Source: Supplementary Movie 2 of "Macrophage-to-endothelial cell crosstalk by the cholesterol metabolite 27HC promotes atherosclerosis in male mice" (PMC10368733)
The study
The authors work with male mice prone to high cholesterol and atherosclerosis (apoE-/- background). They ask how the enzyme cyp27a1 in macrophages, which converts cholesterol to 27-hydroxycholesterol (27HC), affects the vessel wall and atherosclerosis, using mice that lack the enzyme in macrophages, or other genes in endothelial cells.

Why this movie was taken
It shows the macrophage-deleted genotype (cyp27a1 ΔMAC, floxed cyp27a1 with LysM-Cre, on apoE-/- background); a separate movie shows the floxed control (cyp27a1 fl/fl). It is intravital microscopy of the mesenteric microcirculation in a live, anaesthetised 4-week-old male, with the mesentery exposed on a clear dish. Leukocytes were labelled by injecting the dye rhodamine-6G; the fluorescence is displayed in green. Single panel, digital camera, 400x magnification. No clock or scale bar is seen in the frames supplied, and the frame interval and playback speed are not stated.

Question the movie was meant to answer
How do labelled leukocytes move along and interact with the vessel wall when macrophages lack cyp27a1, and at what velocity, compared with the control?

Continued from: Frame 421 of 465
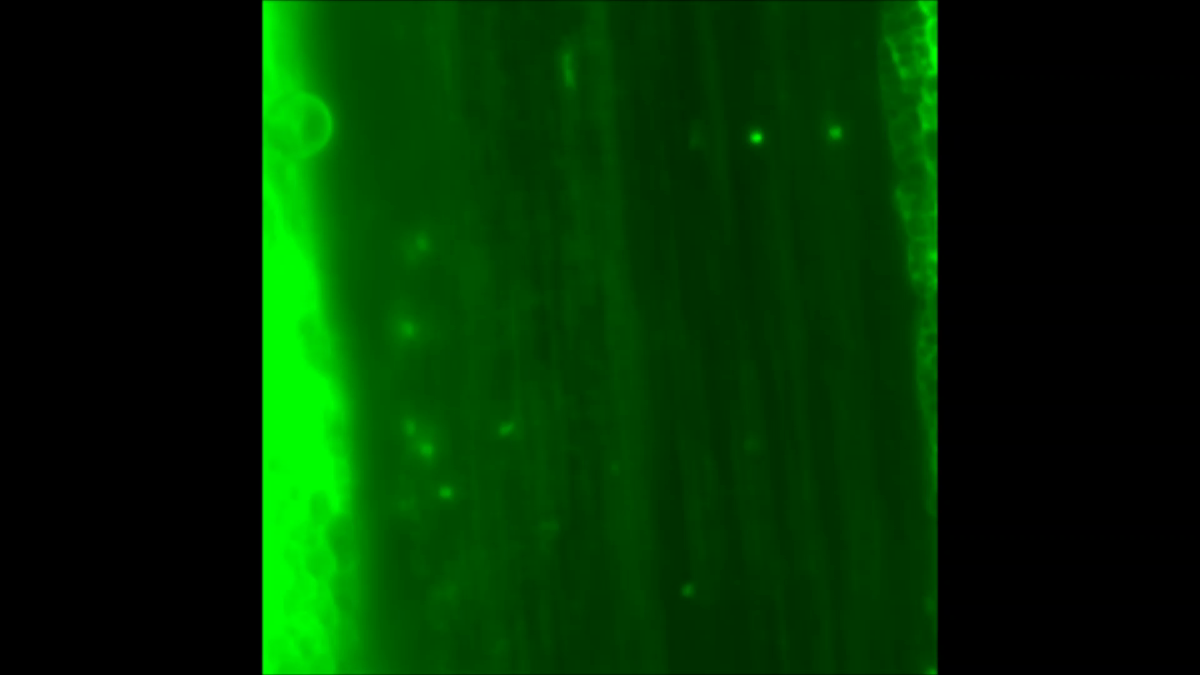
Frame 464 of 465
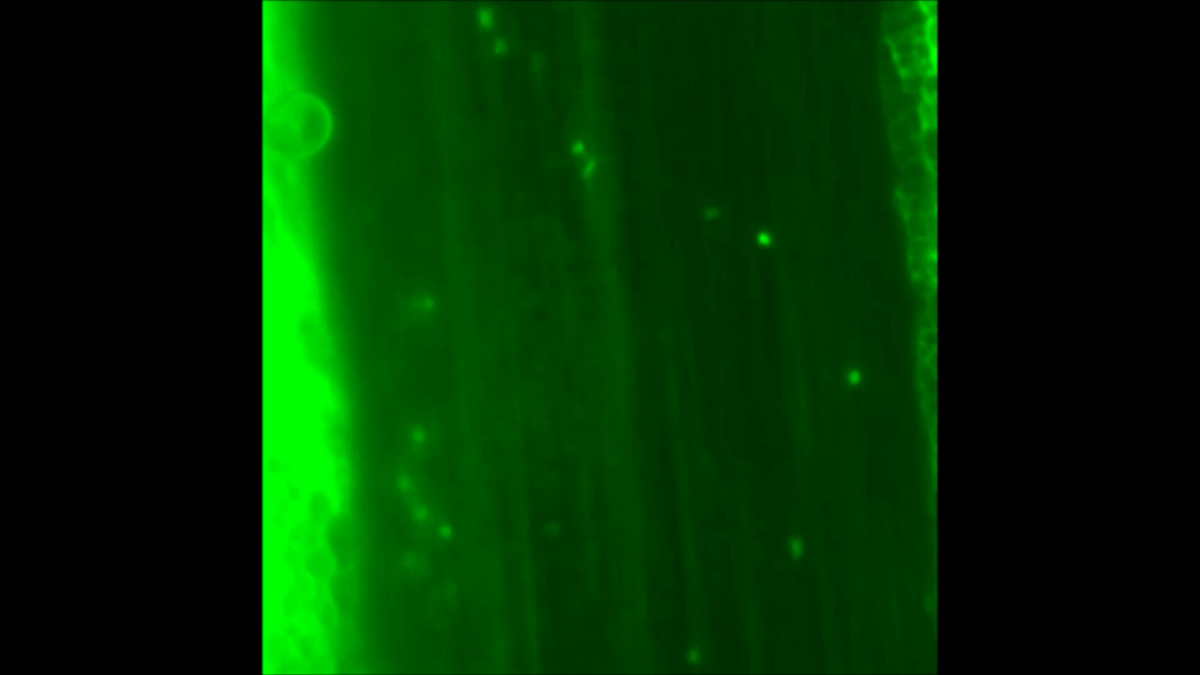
The endothelium keeps catching leukocytes whose bonds fail, and none of the rollers arrests. The upper roller near the far tissue edge smears into a streak, covers about fifteen diameters in all, then rounds up and brakes to a creep. Mid-view behind it, another leukocyte appears, darts about thirteen diameters in a matching lane and begins to slow, probably a brief tether followed by release and partial recapture. Surges elsewhere are staggered, favouring local bond loss.

Beside the bright tissue edge, the leading bright leukocyte is slowest, at under three diameters, so those behind close up into a train; a dim cell farther ahead also slows almost to a stop by the end. The oblique pair first closes, then reopens, confirming weak contact. A stickier patch or sheltering from shear could explain the bunching.

The leukocyte probably recaptured last time vanishes again, while at least two enter upstream. The dim body and small spot stay fixed. Rolling and recruitment thus persist without macrophage cyp27a1, but any change in velocity needs the control and a time scale.

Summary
In this broad mesenteric vessel, probably a large venule or small vein, blood flow pushes leukocytes along while brief bonds to endothelium, presumably selectin-mediated, hold them back. Erythrocytes stay dark because they lack the mitochondria that take up rhodamine-6G. By frame 47 all tracked cells were rolling the same way, after a brief shared slowing, and several had been caught from the blood within the view. Cells then crept, lurched, stretched and braked at mostly separate times, pointing to local bond failure and re-formation. Released cells seemed to be caught beside another in the central lane (frames 80–92), building a slow triad (frames 104–149) that dispersed by frame 176. Pace was unusually even around frame 245. Around frames 296–323 and 421, cells vanished and similar ones appeared downstream in the same lane; one was followed as joined streaks. Around frames 362–392 many cells changed speed together, so flow contributes too, though most speed variation was individual. Leukocytes kept entering to the end. No tracked roller arrested; a dim body stayed fixed throughout, either adherent or resident.

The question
Without macrophage cyp27a1, leukocytes still tether and roll, with intermittent leaps of about fifteen to twenty cell diameters, and no roller converts to firm adhesion. About 12 labelled bodies are visible at a time, against about 62 in the floxed-control movie, whose visible vessel is narrower. Tracked cells advance about twice as far per recorded image here (about 5.8 against 2.8 pixels; leukocytes have the same apparent size in both). This fits weaker engagement and faster rolling when less 27HC reaches the endothelium. It is one vessel per genotype, however: true velocity cannot be stated without a scale and frame interval, the comparison assumes both movies were captured at the same rate, and 27HC, shear and circulating leukocyte number are not shown. Matched recordings in several mice are needed.

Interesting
1. Leukocytes detach and re-tether downstream (frames 92, 296, 323, 421). One flight covered about ten diameters per image, far faster than rolling, so average velocity mixes slow rolling with flight. Quite sure for the streaked cell, less for the identity of others. Fast imaging of sparse, photoconverted leukocytes, with P-selectin blockade, would show what recaptures them.

2. Rollers bunch and separate: the triad (frames 104–176), the pair (frames 362–464) and the train beside the bright tissue edge (frame 464). Sticky endothelial patches, lower shear or leukocyte contacts could slow them. Sure of bunching, unsure of cause. Mapping slow sites over many passages, staining P-selectin and blocking L-selectin or PSGL-1 would distinguish these.

3. Visible leukocytes fluctuate, from about ten to nearly twenty and back, with no steady rise, so this recording gives no sign of progressive activation. Yet surgical exposure alone mobilises P-selectin and induces rolling in mouse cremaster venules (PMC4396399), so a difference in time since exposure could contribute to the contrast with the control. Moderately sure of the counts, unsure of the confound. Counting rolling flux at fixed times after exposure, with mast-cell stabilisation, would test it.

